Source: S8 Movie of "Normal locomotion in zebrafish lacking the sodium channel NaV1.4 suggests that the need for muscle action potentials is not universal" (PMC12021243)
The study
The authors ask what voltage-gated sodium channels, and the action potentials they generate, contribute to skeletal muscle function in zebrafish. They compare wild-type fish with fish lacking both genes for the muscle sodium channel NaV1.4, using behavior, electrophysiology, calcium imaging and simulation.

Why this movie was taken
It tests wild-type fibers under drug block of sodium channels. Trunk muscle of 5-day-old wild-type embryos was dissociated with collagenase so that the drug could reach the fibers. The transgenic line expresses the calcium indicator GCaMP7a (brighter when calcium rises) under the mylz2 promoter, used to identify fast fibers. Fibers lie in a droplet of Tyrode's solution with 1 µM tetrodotoxin (TTX), a sodium channel blocker. Acetylcholine (10 µM solution, also containing TTX) is gently applied; no label in the two frames supplied marks when. Single panel; intensity is shown with the ImageJ "fire" color table (dark blue low, through purple and red, to yellow high). No clock or scale bar is visible in those frames; frame interval not stated.

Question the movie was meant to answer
How does calcium in isolated fibers behave when acetylcholine is applied with TTX present, and in which fibers and when?

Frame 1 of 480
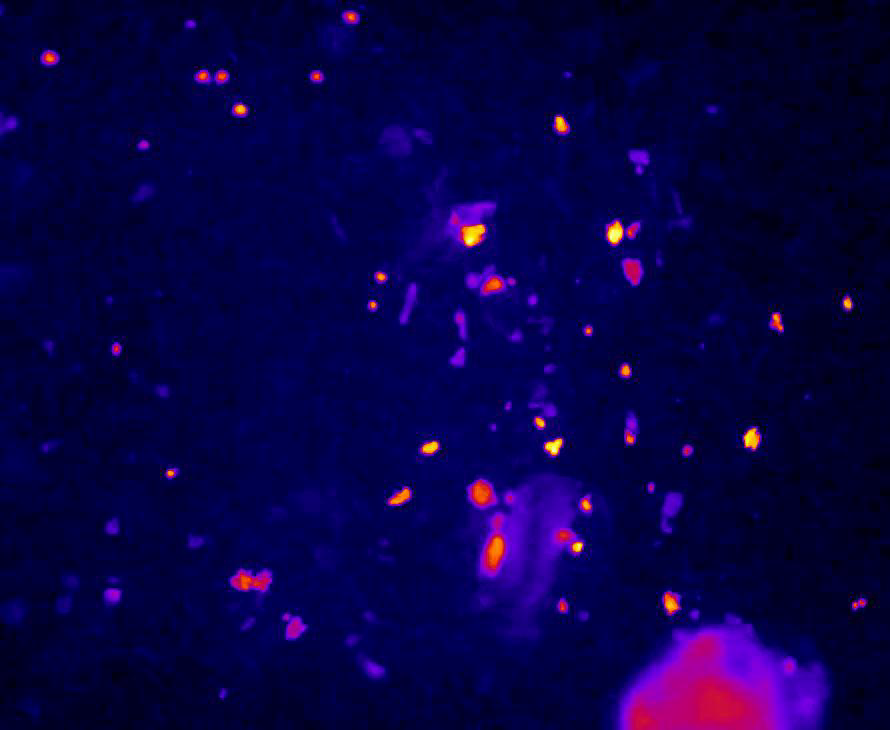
These are fast skeletal muscle fibers freed from the zebrafish trunk, cut off from their motor neurons but probably still carrying nicotinic receptors. In mammalian twitch fibers, acetylcholine opens those receptors, cation entry depolarizes the membrane, and NaV1.4 turns that into an action potential that sweeps along the fiber and into its T-tubules. There CaV1.1 senses the voltage and opens ryanodine receptors, so the sarcoplasmic reticulum releases calcium and the fiber contracts. Zebrafish fast fibers may not need the relay: in adults, many endplates lie on average about 14 µm from any point of the membrane, and CaV1.1 works only as a voltage sensor [PMC12604801]. TTX removes the sodium-channel step, so the experiment asks whether receptor-driven depolarization alone can trigger release.

At this moment the population is mixed. A few slender, rod-shaped cells above the middle of the preparation have weak GCaMP7a signal, as expected of relaxed fibers with low resting calcium; they are the best candidates for a response. Many short or rounded bodies are already bright, probably fibers that hypercontracted or were injured during dissociation and cannot keep calcium out, though thickness and indicator expression also affect brightness. The large bright mass at the edge is probably undissociated tissue, its signal summed over many cells. One frame cannot show whether any calcium is changing, but it is presumably a baseline before acetylcholine arrives.

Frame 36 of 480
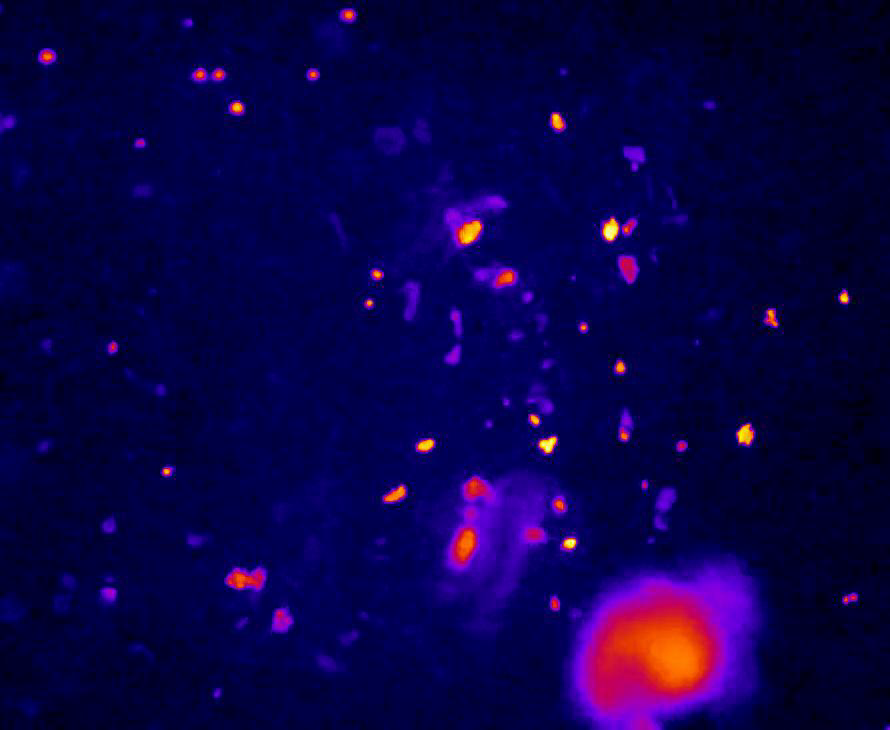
The fibers rest quietly through frame 30, with steady GCaMP7a signal and no spontaneous calcium transients, so the earlier reading of this as a baseline holds. By frame 36 the preparation has been disturbed mechanically. The loose tissue mass has swung further into view, the pale sheet of tissue beside it has shifted, and several central fibers have moved or turned in differing directions, while most others shifted only slightly. Flow from the acetylcholine solution entering the droplet probably did this, though contraction within the mass could contribute.

The isolated fibers show no clear calcium rise yet: the slender, dim ones stay about as dim, and the bright ones stay bright. Only the mass has a brighter core, which might be calcium release, but it has also moved, blurred and exposed a part previously out of view. If acetylcholine has arrived, a receptor-driven response in single fibers has yet to appear.

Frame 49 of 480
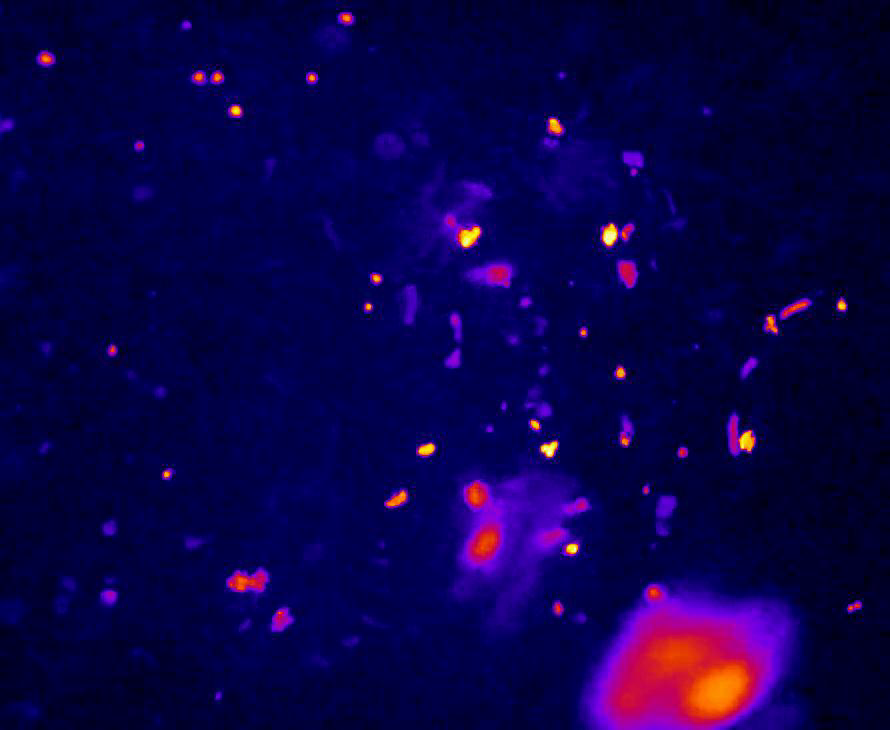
Three isolated fast fibers, on the side of the preparation beyond the tissue mass, now raise their calcium with TTX present. All were nearly invisible at rest. By frame 43 two show GCaMP7a signal, beside bright bodies that barely moved, so they were probably there all along rather than washed in; a third follows by frame 45. The signal builds and persists through frame 49, and the fiber beside the brightest body shortens by roughly a quarter and thickens, so its calcium is driving contraction.

Acetylcholine has probably reached them: with sodium channels blocked, receptor current alone may depolarize these small fibers enough for CaV1.1 to trigger release, although calcium entry through the receptors could contribute. The slender central rods, which I had picked as best candidates, remain unresponsive, perhaps because agonist arrives there later or they are damaged. The mass and pale sheet are still shifting, so their brightness changes remain ambiguous.

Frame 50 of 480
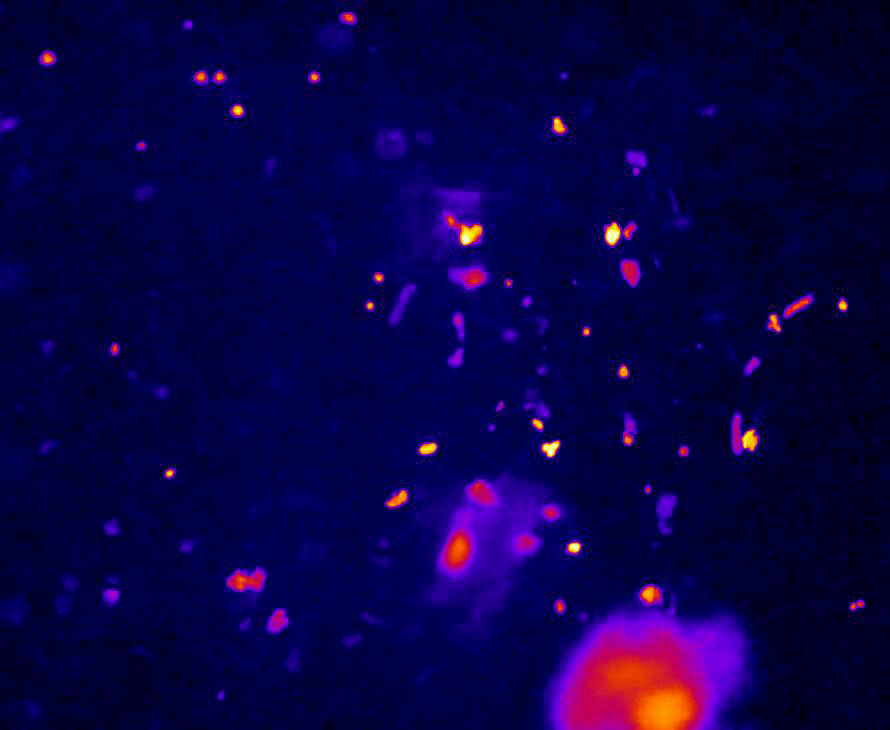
The three responding fast fibers simply hold their calcium over this single frame. Their GCaMP7a signal neither climbs further nor decays, and the one beside the brightest body keeps its shortened length. That fits receptors that are still activated and continued calcium release, but one frame is too short to separate this from slow calcium re-uptake or slow GCaMP7a decay.

No new isolated fiber clearly joins them. The central slender rod tilts but stays dim, so it is being moved rather than activated. A nearby short, bright body slides aside and uncovers a small bright cell, which is not a new response. The tissue mass and pale sheet are carried the same way while most single cells barely move, as expected if solution is still flowing past loosely held tissue. Their bright cores travel with them, giving no sign of a spreading calcium wave. The cell at the mass's edge looks brighter, but the mass is moving away from it and it has sharpened, so a calcium rise there is uncertain.

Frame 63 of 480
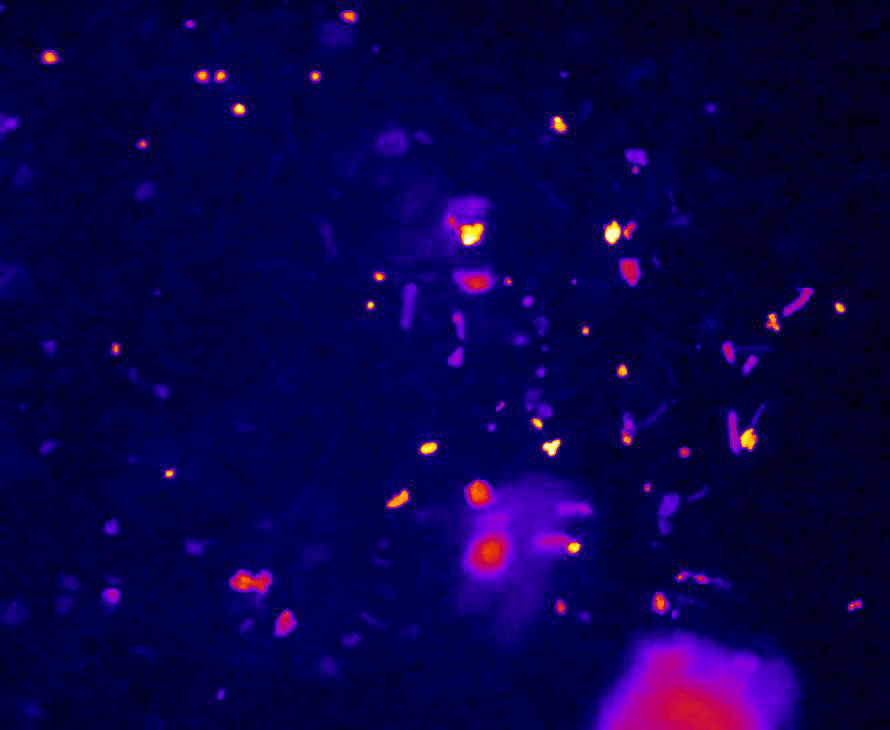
Acetylcholine is now recruiting more fast fibers despite TTX, one after another. Two new fibers raise their GCaMP7a signal by about frame 54, next to the first three responders: a short one, and a slender one behind the brightest body. By frames 57–59 two more thin fibers light up closer to the center, and by about frame 61 a fifth appears as a thin line beside the short one; all are visible at frame 63. This staggered, mostly inward order fits agonist spreading through the droplet, with each fiber responding on arrival, though differing sensitivity could contribute. It also supports my earlier guess that the central rods have simply not yet been reached; the main one still only turns, without clearly brightening.

The first responders diverge. The outermost fiber bends and loses about a quarter of its peak signal, perhaps as calcium is pumped back while receptors desensitize, although bending may also shift its focus. The fiber beside the brightest body stays contracted with only slightly less signal, and the small one between them holds a plateau.

The mass has drifted away, so small cells at its edge may merely be uncovered. The pale sheet's cells are displaced and streaked by motion, not clearly activated.

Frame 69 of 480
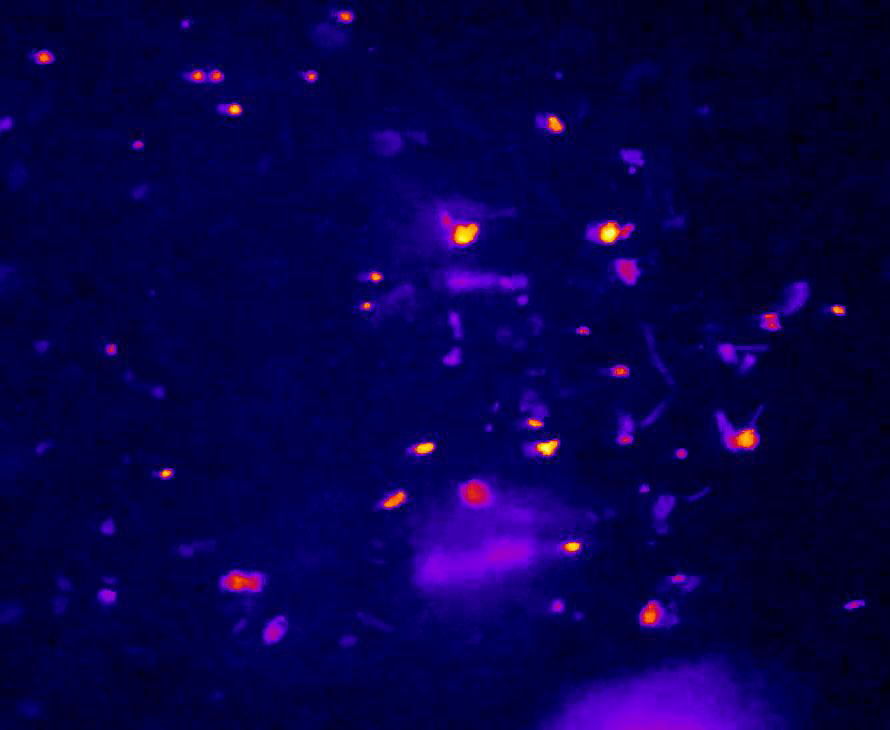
Calcium recruitment continues slowly under TTX. One more long, thin fast fiber, lying between the first responders and the center, goes from barely detectable GCaMP7a signal at frame 63 to a clear wavy line by frames 67–69. It builds over several frames and stays in place, which argues against it having drifted into view. Graded, receptor-driven depolarization could rise this way, but the slowness cannot by itself show that action potentials are absent: fibers in the companion movie of 3-day wild-type fish, whose title mentions no TTX, also light up over many frames, and slow agonist arrival and the indicator would both smooth the signal. The two thin fibers beside and below it keep their raised calcium.

The fiber beside the brightest body begins to ease: by frame 67 its signal is about a fifth below its peak near frame 49 and it is about a tenth longer, as expected when falling calcium frees its contractile filaments. The outermost early responder curls further, consistent with continued contraction or with being pushed. The central rod only rocks and still does not activate.

The tissue sheet swings back and forth, then at frame 69 a stronger disturbance smears nearly every cell in one direction. The sudden dimming of the mass, the sheet's core and many bright cells is therefore motion blur, not calcium re-uptake.

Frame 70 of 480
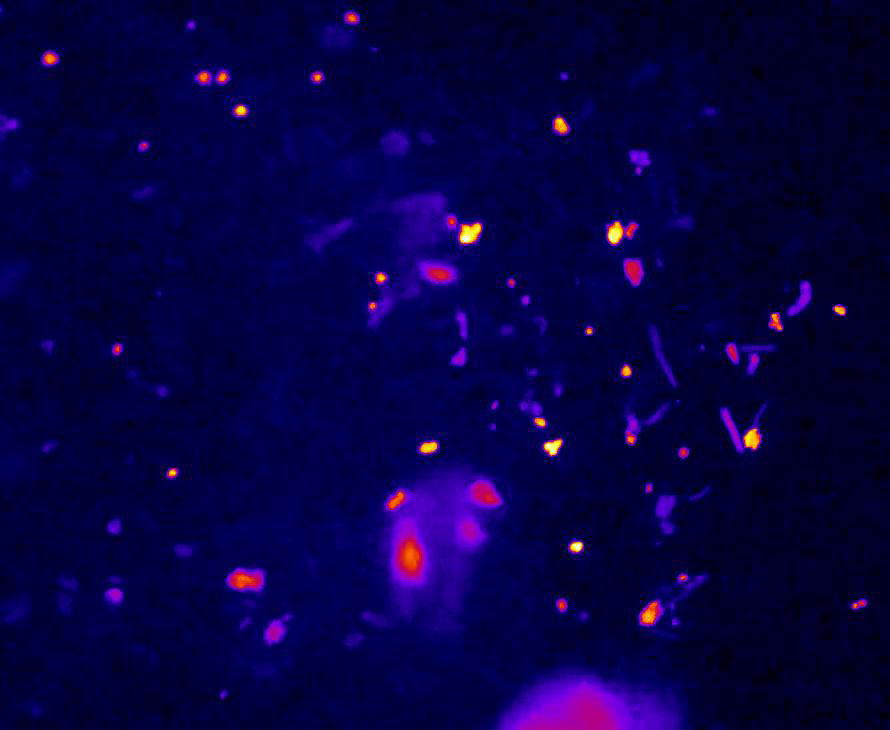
The fast fibers that had already responded keep their calcium raised; nothing clearly new is recruited in this single frame. What changes is mechanical: the jolt eases and most isolated cells come back into sharp outline. The bright bodies and the sheet's core regain their GCaMP7a signal at once, which supports reading their dimming at frame 69 as blur rather than calcium re-uptake.

With the smear gone, the long thin fiber recruited most recently is still clearly lit along its length, as are its thin neighbor, the fiber beside the brightest body and the curled outermost responder. Sustained calcium under TTX fits continued receptor-driven depolarization, although slow clearance or slow indicator decay would look the same over so short a time.

A slender fiber beside the bright cell at the lower edge of this group is now distinct, but it was smeared before, so a new response is uncertain. The tissue sheet and mass are still being displaced, so their brighter cores are not evidence of release.

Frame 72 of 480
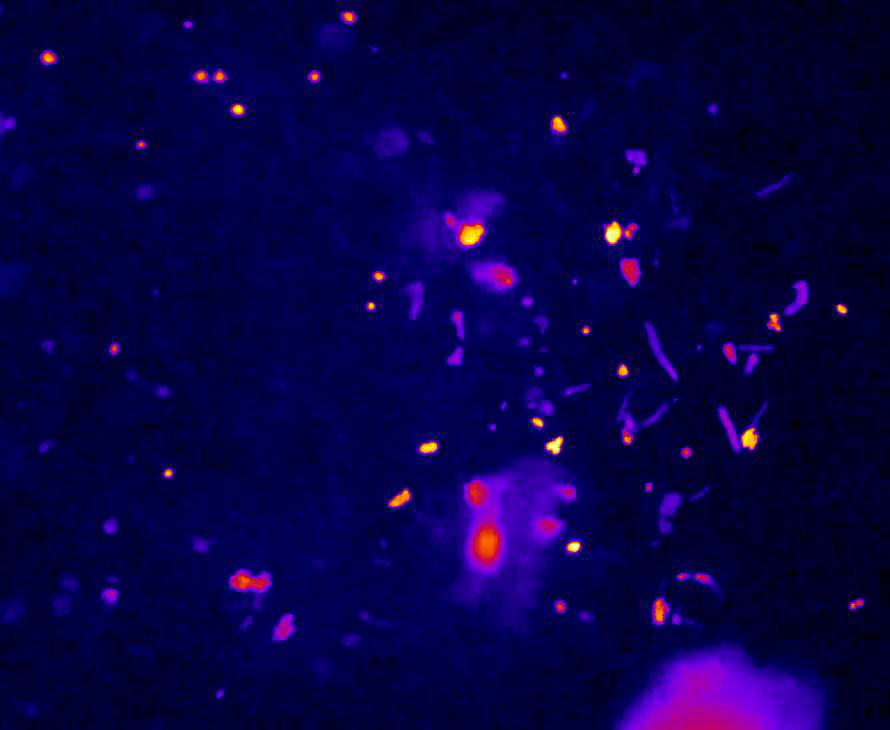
The earlier responders hold their calcium through another burst of flow, and recruitment may be extending to fibers around them. The long, thin fiber recruited near frame 67 stays in place and looks slightly brighter along its length, while the fiber beside the brightest body and the curled outermost one remain lit. This is the persistent, fiber-by-fiber signal expected if receptor current keeps these cells depolarized without sodium channels.

At the lower edge of this group, the slender fiber left uncertain at frame 70 folds into a compact spot, then an arc with a much brighter segment. Calcium-driven contraction could do this, but the adjoining body also turns, so being pushed may contribute. Another slender fiber appears beyond the outermost responder within one frame, where nothing was detectable before; activation or arrival from another focal plane are both possible.

Near the center, a small cell merely swings into an elongated profile. The sheet and mass are swept toward the responders, so their brightness changes still do not show release.

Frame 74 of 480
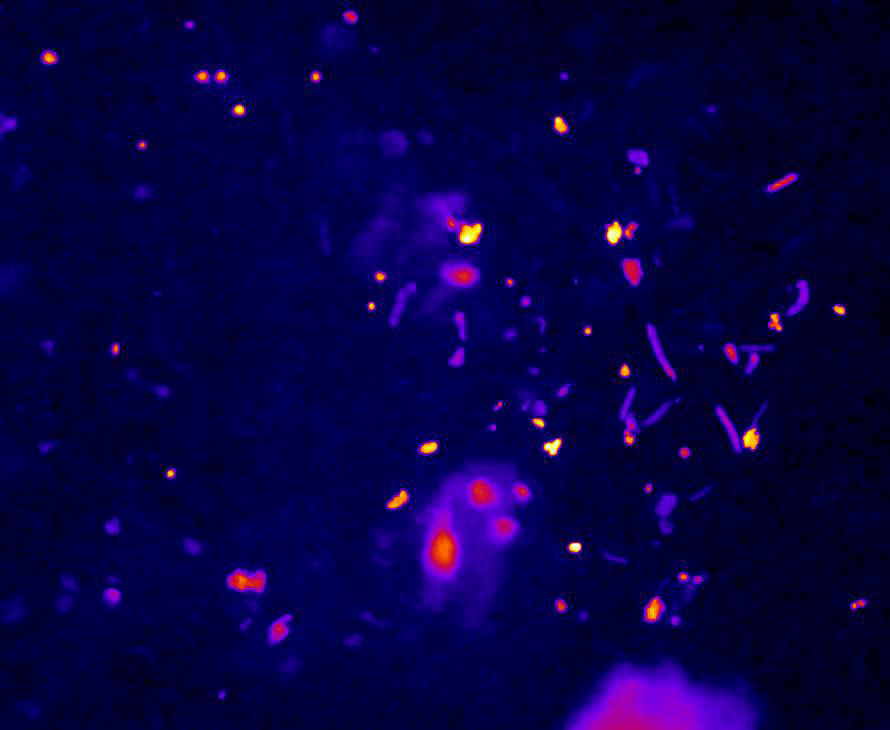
Calcium is now clearly rising in another isolated fast fiber despite TTX, which settles a doubt from frame 72. The slender fiber beyond the outermost responder stays in place while its GCaMP7a signal climbs steeply over frames 73 and 74, and it becomes roughly a fifth shorter. Focus alone would not readily explain brightening together with shortening, so calcium is probably engaging its contractile filaments, most likely by receptor depolarization reaching CaV1.1's threshold. Its rise is faster than the long thin fiber's, perhaps reflecting steeper agonist arrival or denser receptors.

That long fiber holds its calcium and brightens slightly, most at its lower end. Closer to the center, a thin fiber beside a small bright body goes from a faint streak to a clear rod over the same frames. Between the tissue sheet and the lower group, a faint thin fiber appears at frame 73 and persists, so it may be joining.

The folded fiber at the lower edge loses its arc and leaves two compact spots, making tumbling at least as likely as activation. The central rod still only swings, and the sheet drifts back, uncovering small cells.

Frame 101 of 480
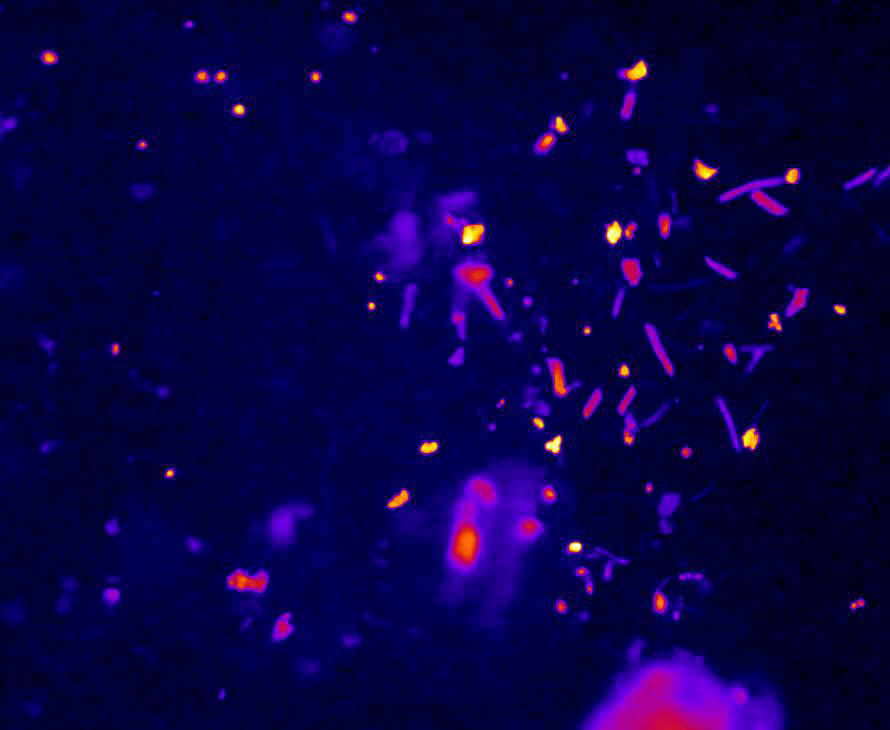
Acetylcholine now recruits fast fibers in a broad wave under TTX, and calcium in several climbs high enough for strong contraction. Fibers light up at staggered times on the side of the first responders. Three nearer the center follow in inward order: one is faint by frame 79, another, below the pale sheet, by frame 83, and a third by frame 87. Their GCaMP7a signal builds over several frames while they stay in place, and the first and third thicken, supporting arriving agonist and graded depolarization. The central rod and most far-side cells remain unchanged. One blurred body above the far-side clump is an exception: it appears by frame 83 and about doubles its peak signal by 101, so agonist may not spread as a simple front, although an out-of-focus body could also have settled there.

The fiber that rose steeply at frame 74 has collapsed into a compact, very bright body, and two others brightened and compacted similarly. Unattached fibers can probably hypercontract this way, though this one also turned and may be seen partly end-on.

The curled early responder is now shorter and brighter, so its dimming at frame 63 was probably focus rather than lasting calcium re-uptake. The fiber beside the brightest body relaxes: since frame 74 it has lengthened by roughly a fifth while losing about a quarter of its signal, so one fiber's contraction reverses while others are only starting.

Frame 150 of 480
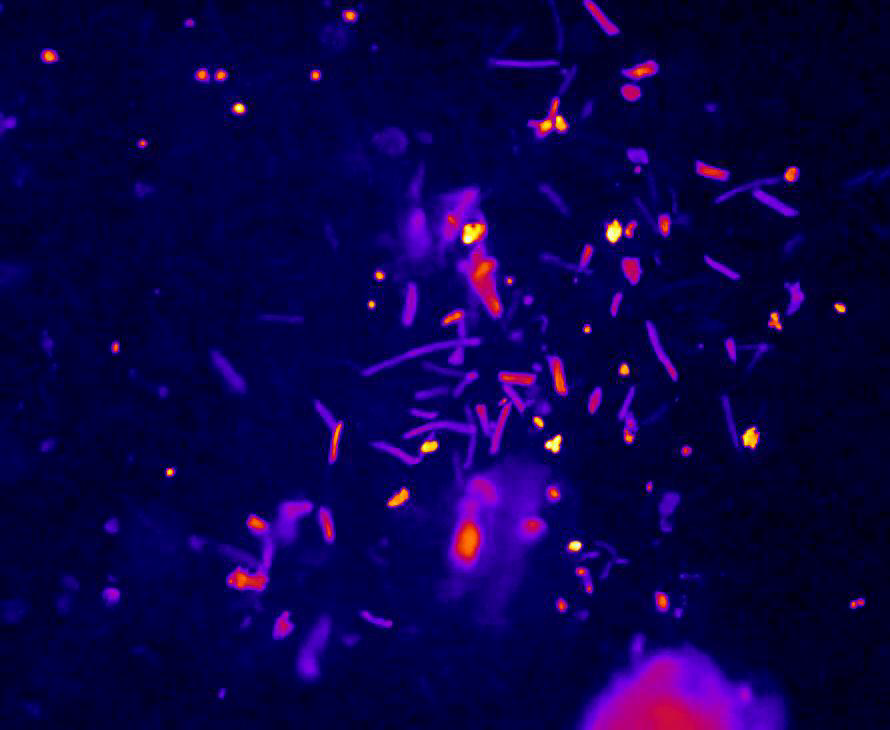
The acetylcholine response now crosses the center and reaches the far side, although TTX should still prevent action potentials. Thin fast fibers between the tissue sheet and the upper cluster appear from about frame 109, and most are lit by 134–142. Far-side fibers, barely detectable before, light up from about frame 118, some before parts of the center, and one becomes intensely bright by 142. Their GCaMP7a signal builds in place over many frames, which fits spreading agonist and receptor depolarization. One long curved fiber shows clear signal toward the early responders by frames 132–135 and at its other end about ten frames later, as local activation without an action potential might do. A neighboring curved fiber of similar orientation lights along its whole length within about three frames, so thickness, focus or two overlapping fibers could contribute.

Behind this front, several early responders dim, and one lengthens and thins slightly, probably as receptors desensitize and the reticulum reclaims calcium. A compact, very bright fiber there eases into a dimmer rod, so some compaction I called hypercontraction is reversible. The pale central rod that had only rocked now brightens by nearly half between frames 101 and 137 without changing length, so calcium is probably rising there too, and late agonist arrival, rather than damage, would explain its long silence.

